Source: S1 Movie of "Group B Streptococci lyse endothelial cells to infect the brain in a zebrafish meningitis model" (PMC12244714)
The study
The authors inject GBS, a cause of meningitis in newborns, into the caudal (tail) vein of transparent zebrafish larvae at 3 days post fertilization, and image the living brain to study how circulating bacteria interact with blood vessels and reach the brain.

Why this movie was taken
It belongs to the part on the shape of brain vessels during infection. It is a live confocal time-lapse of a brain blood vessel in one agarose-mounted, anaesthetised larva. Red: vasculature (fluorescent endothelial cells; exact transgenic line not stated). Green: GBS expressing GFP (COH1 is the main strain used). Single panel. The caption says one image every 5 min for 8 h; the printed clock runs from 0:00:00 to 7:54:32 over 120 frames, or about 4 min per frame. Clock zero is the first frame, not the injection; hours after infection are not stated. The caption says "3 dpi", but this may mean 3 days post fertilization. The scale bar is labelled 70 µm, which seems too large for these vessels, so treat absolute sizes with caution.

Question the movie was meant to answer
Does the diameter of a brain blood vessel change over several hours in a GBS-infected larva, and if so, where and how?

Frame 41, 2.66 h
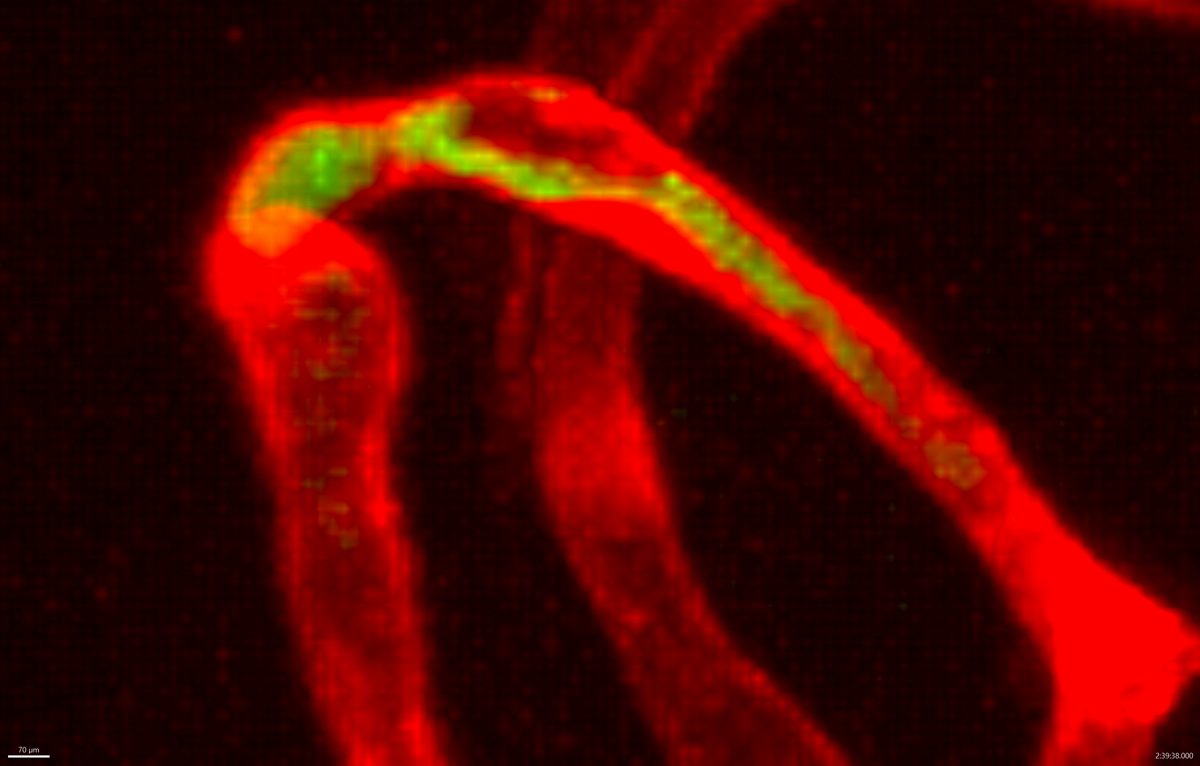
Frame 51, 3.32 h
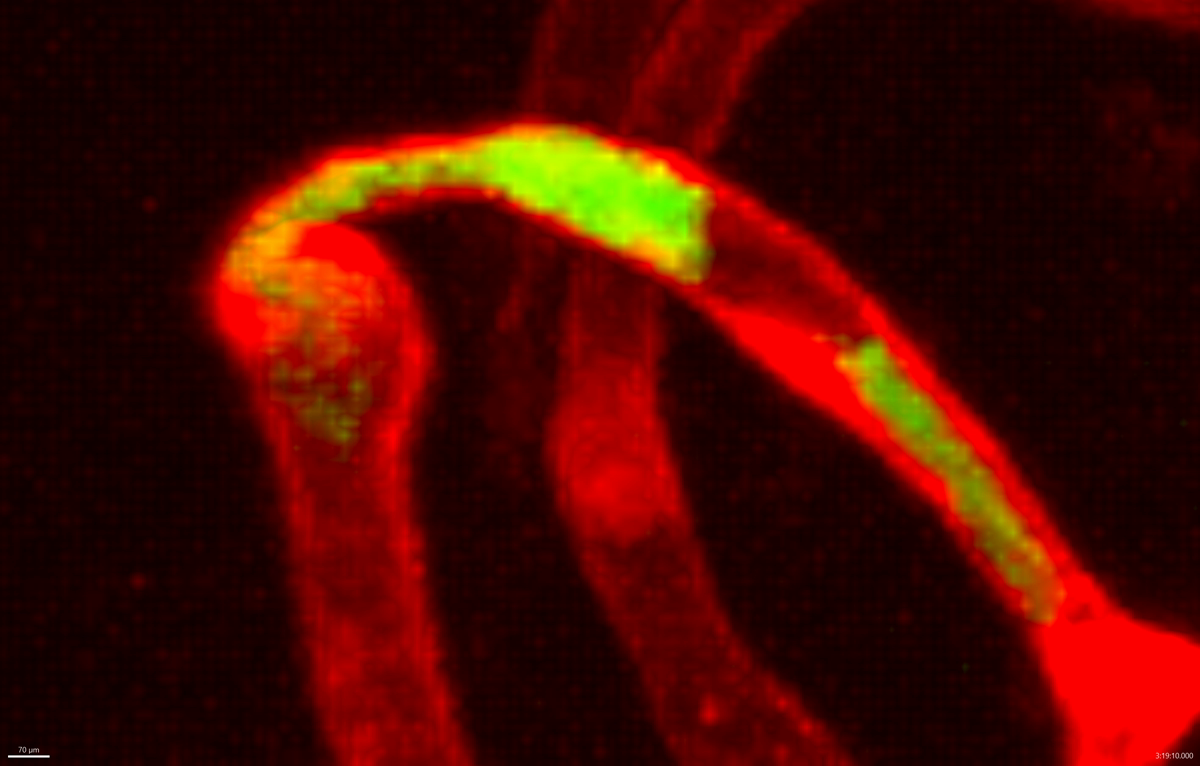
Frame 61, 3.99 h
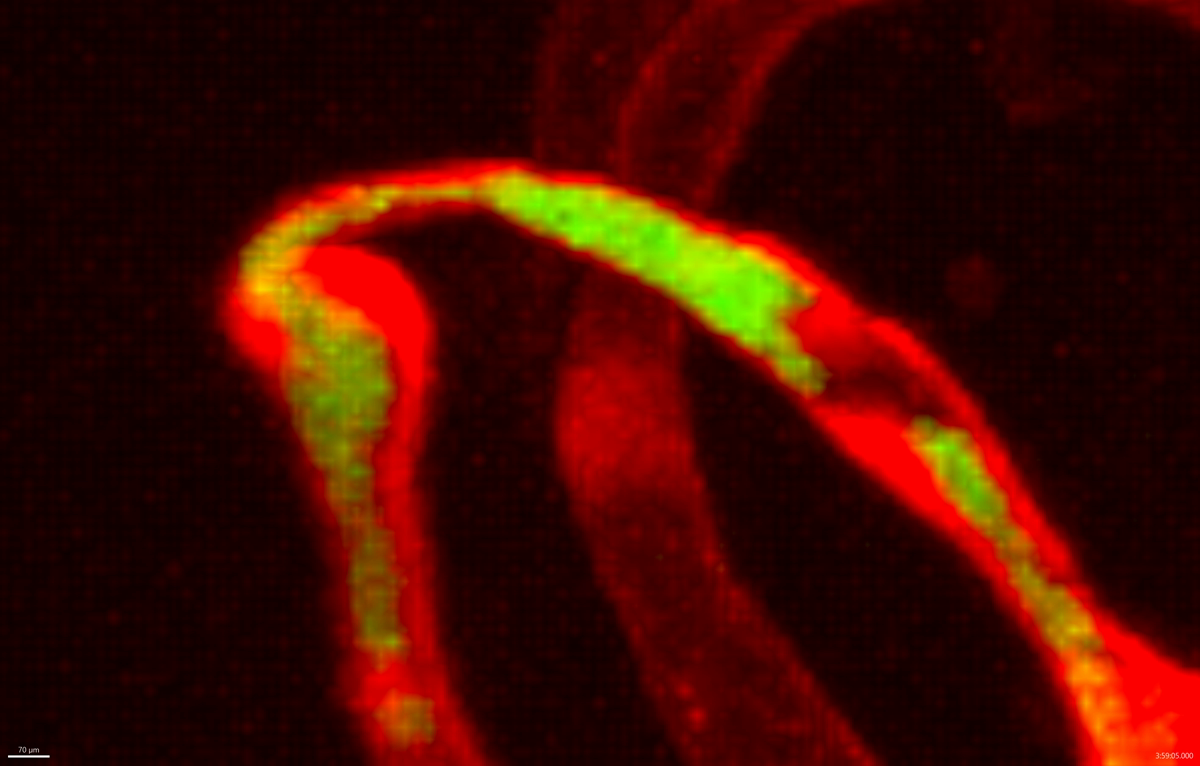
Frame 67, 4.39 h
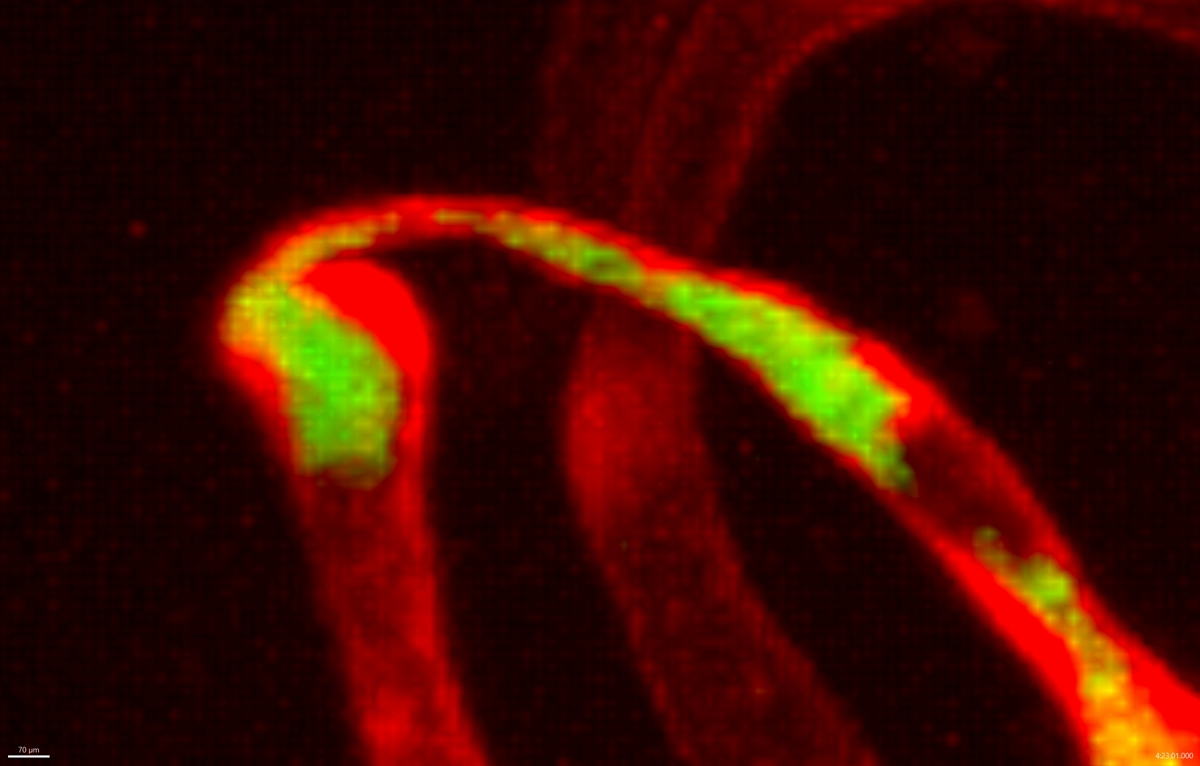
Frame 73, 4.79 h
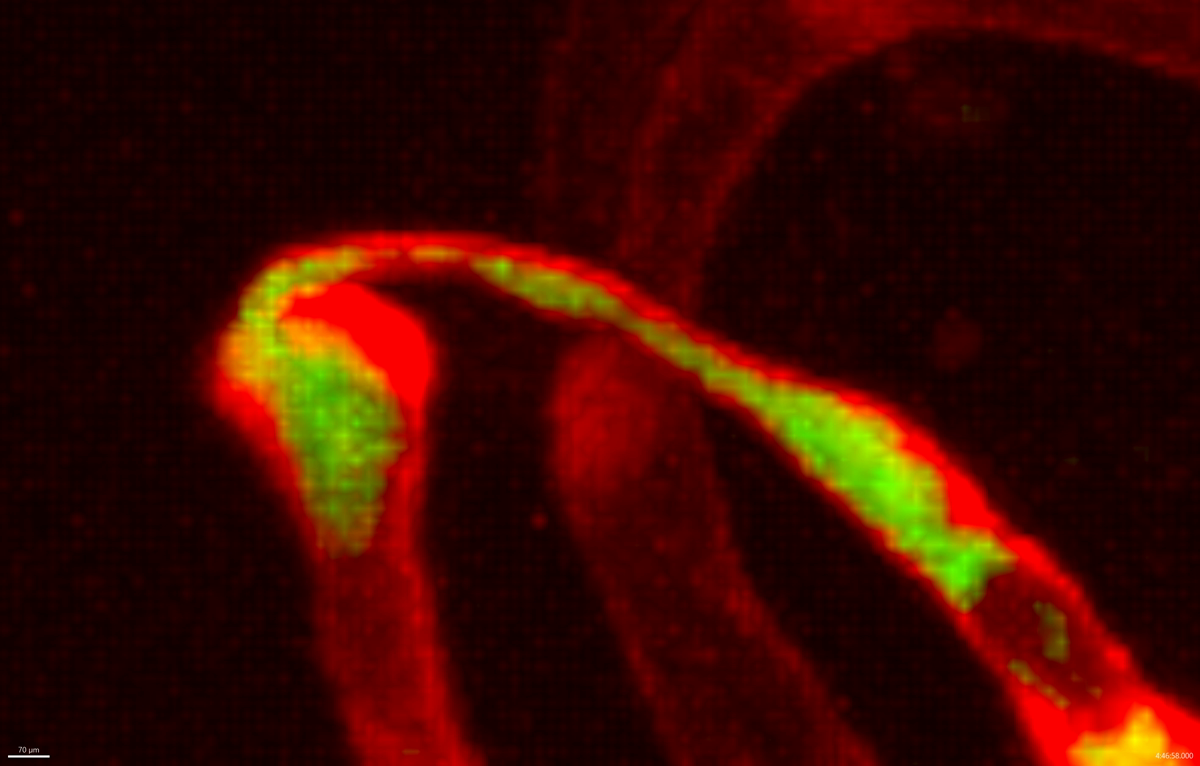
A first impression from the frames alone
Wall and bacterial plug travel together, as if the tube is drawn out lengthwise. Seen: from 3.1 to about 4.8 h the plug, the pocket ahead of it, the head of the far column and a thick endothelial body on the inner wall all shift toward the far junction, while the bend stays nearly in place. The plug slims and lengthens at nearly constant projected area, and the crown behind it thins. Bacteria flushed through a fixed tube should slide past wall landmarks; here they keep station with the endothelial body until about 4.25 h. Inference: the plug grips the wall and is dragged by pressure or flow, the wall is stretched between bend and junction, or an endothelial cell crawls along the vessel and takes adherent bacteria with it. An occluding plug pulling on a capillary wall would be an unusual mechanical cause of thinning.

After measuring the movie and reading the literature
Vessel-wall body and bacterial plug travel together
In one infected zebrafish brain vessel, a bulky piece of the vessel wall slid along to the next junction, with the front of a bacterial plug keeping pace for about an hour while the stretch behind narrowed; the wall piece was already moving before bacteria filled the vessel, which fits wall cells leaving a blocked segment better than a plug stretching it, but the cause is untested.

What cannot be tested comes first. This is one vessel in one larva, in the paper's only movie, without nuclear, junction or perfusion labels and without an uninfected control. Cause is therefore inference.

What is seen: a bulky red body on the inner wall of an arched brain vessel moves towards a junction as the lumen fills with GFP bacteria. It was tracked in 37 of 37 frames and goes from 36% to about 93% of the bend-to-junction path, which itself lengthens only about 10%. From frame 47 to 64 the plug head stays 86-149 px from it; after that the body pulls ahead, to 226 px by frame 70. The plug slims at nearly constant projected area. The crown behind narrows from about 150 to 42 px. So the reader's co-travel is there, ending near 4.2 h as stated.

Two measurements go against 'the plug draws the tube out'. The body moves as fast before the lumen is filled (18.8 px per frame, frames 38-46) as just after (16.9). And the plug is not a piston: its tail hardly moves until frame 60 while its head advances. Uniform stretch fails because fractional position is not conserved.

Two measurements limit my own reading. Bacteria already lie against the body at frames 38-46 and fill up to 43-73% of the lumen width, so only the lumen-filling plug, not all bacterial traction, is excluded as the starter. Body and plug also share slow and fast phases, as mechanical coupling would predict, although their frame-to-frame steps do not correlate (r=-0.23, n=25).

The best account, at about even odds, is that wall cells leave a poorly perfused segment, which narrows behind them and squeezes bacteria forwards. The nearest precedent is in larval zebrafish brain: beads blocking flow caused thinning and pruning in 7 of 7 cases, and at least 37 of 45 nuclei moved to neighbouring segments. Obstructed mouse capillaries retract over days. The segment here narrows but is not seen to disappear, and the speed is high.

The source paper shows constriction beside colonies and lost perfusion (Fig 7) and distorted junctions in still images (Fig 5), and cites this movie for dilation. I found no report of moving wall bodies. What remains new is one bacterial example of a known kind of remodelling.

A deciding test: nuclear and junction reporters with dextran, in infected and bead-blocked vessels. Migration predicts neighbour exchange starting at flow loss, with beads as well; traction predicts motion only where bacteria touch the wall.

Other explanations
1. Bacteria grip the wall and drag it (about 20%). For: gap nearly steady in f47-64, a patch on the outer wall also moves, shared slow and fast phases, GFP against the body from f38. A dragged wall stretches behind and compresses ahead, so arrival at the junction does not exclude it. Against: the body does not speed up when the plug fills the lumen (18.8 then 16.9 px/frame); the plug tail stays put to f60; the body then outruns the plug; frame-to-frame steps do not correlate.

2. A shared push or pull, such as pressure, or the junction and tissue shifting, moves wall and contents together (about 10%). For: shared phases, the junction leaves the frame. Against: the junction edge moves only 5-6 px/frame to f54 and the body closes on it (546 to 311 px, f38-54).

3. Uniform lengthwise stretch (under 5%). Against: it would conserve fractional position, which goes from 0.36 to about 0.93 while the path lengthens about 10%.

4. Rotation, drift or tilt as the main cause (about 5%). The view does change, but foreshortening cannot carry a mark from one third of a segment to near its end.

5. A dying or detached cell carried along (about 10%). The paper reports PI- and annexin V-positive endothelial cells (Fig 3). Against: the body stays on the inner wall until it reaches the junction.

Added element, not exclusive: a division at the bend (about 10%). Lens-shaped swelling f32-34, cleft f35, two masses f38; a fold or two parting cells look the same without nuclei.

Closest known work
Nearest: PMC3419171 (Chen 2012; passages read). Same: zebrafish larval brain vessels thin and collapse while at least 37 of 45 traced nuclei move to adjacent segments; 6.3 µm beads that blocked flow gave thinning and pruning in 7 of 7. Different: beads, not bacteria; no occluder reported travelling with a wall cell; serial imaging.

PMC5919759 (passages read): obstructed mouse cortical capillaries pinch at one end and retract, with nuclei gathering at the branch point; over days.

PMC8318303 (passages read) and PMC3795766 (passages read): zebrafish caudal vein and eye vessel; nuclei migrate as a branch narrows, over hours. PMC3795766 adds that loss of perfusion alone is not enough when flow is blocked globally.

PMC12431238 (passages read): mycobacterial occlusion of zebrafish brain vessels with dilation and transient occlusion; no wall-body movement in those passages.

PMC4401640 and PMC4401649: search results only.

Left as new: one example with living bacteria as the possible occluder, on a 2-3 h scale, with the plug front keeping station with a wall body for about an hour.

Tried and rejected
- My earlier claim that the plug cannot have started the motion: narrowed. GFP is within 15 px of the body from f38, so only the lumen-filling plug (f46-47) is ruled out as starter.
- Pace-matching as proof of coupling: frame-to-frame step correlation r=-0.23, n=25, p=0.28; only the coarse phases and gap agree.
- 2D junction edge at f56-60: the tracker jumped to the body (distances 54 and 30 px), so its 54-60 values are discarded.
- Wall-texture kymograph for fixed marks: crossing vessel and compression noise hid fine tracks; only the outer patch was legible.
- Phase correlation on neighbour and post: dy held near zero, probably by the fixed grid pattern; replaced by a jittery intensity peak.
- Automatic junction edge on the path: fails in most frames; total path length used.
- Outer patch: the automatic track jumps between objects before f60, so only f61-74 is used.
- Width has false dips at the dim pocket (for example f64, s=620-720) and these were ignored.
- Searches for bacterial plugs deforming vessels, infected brain-vessel cell movement, and clots dragging endothelium: no match.

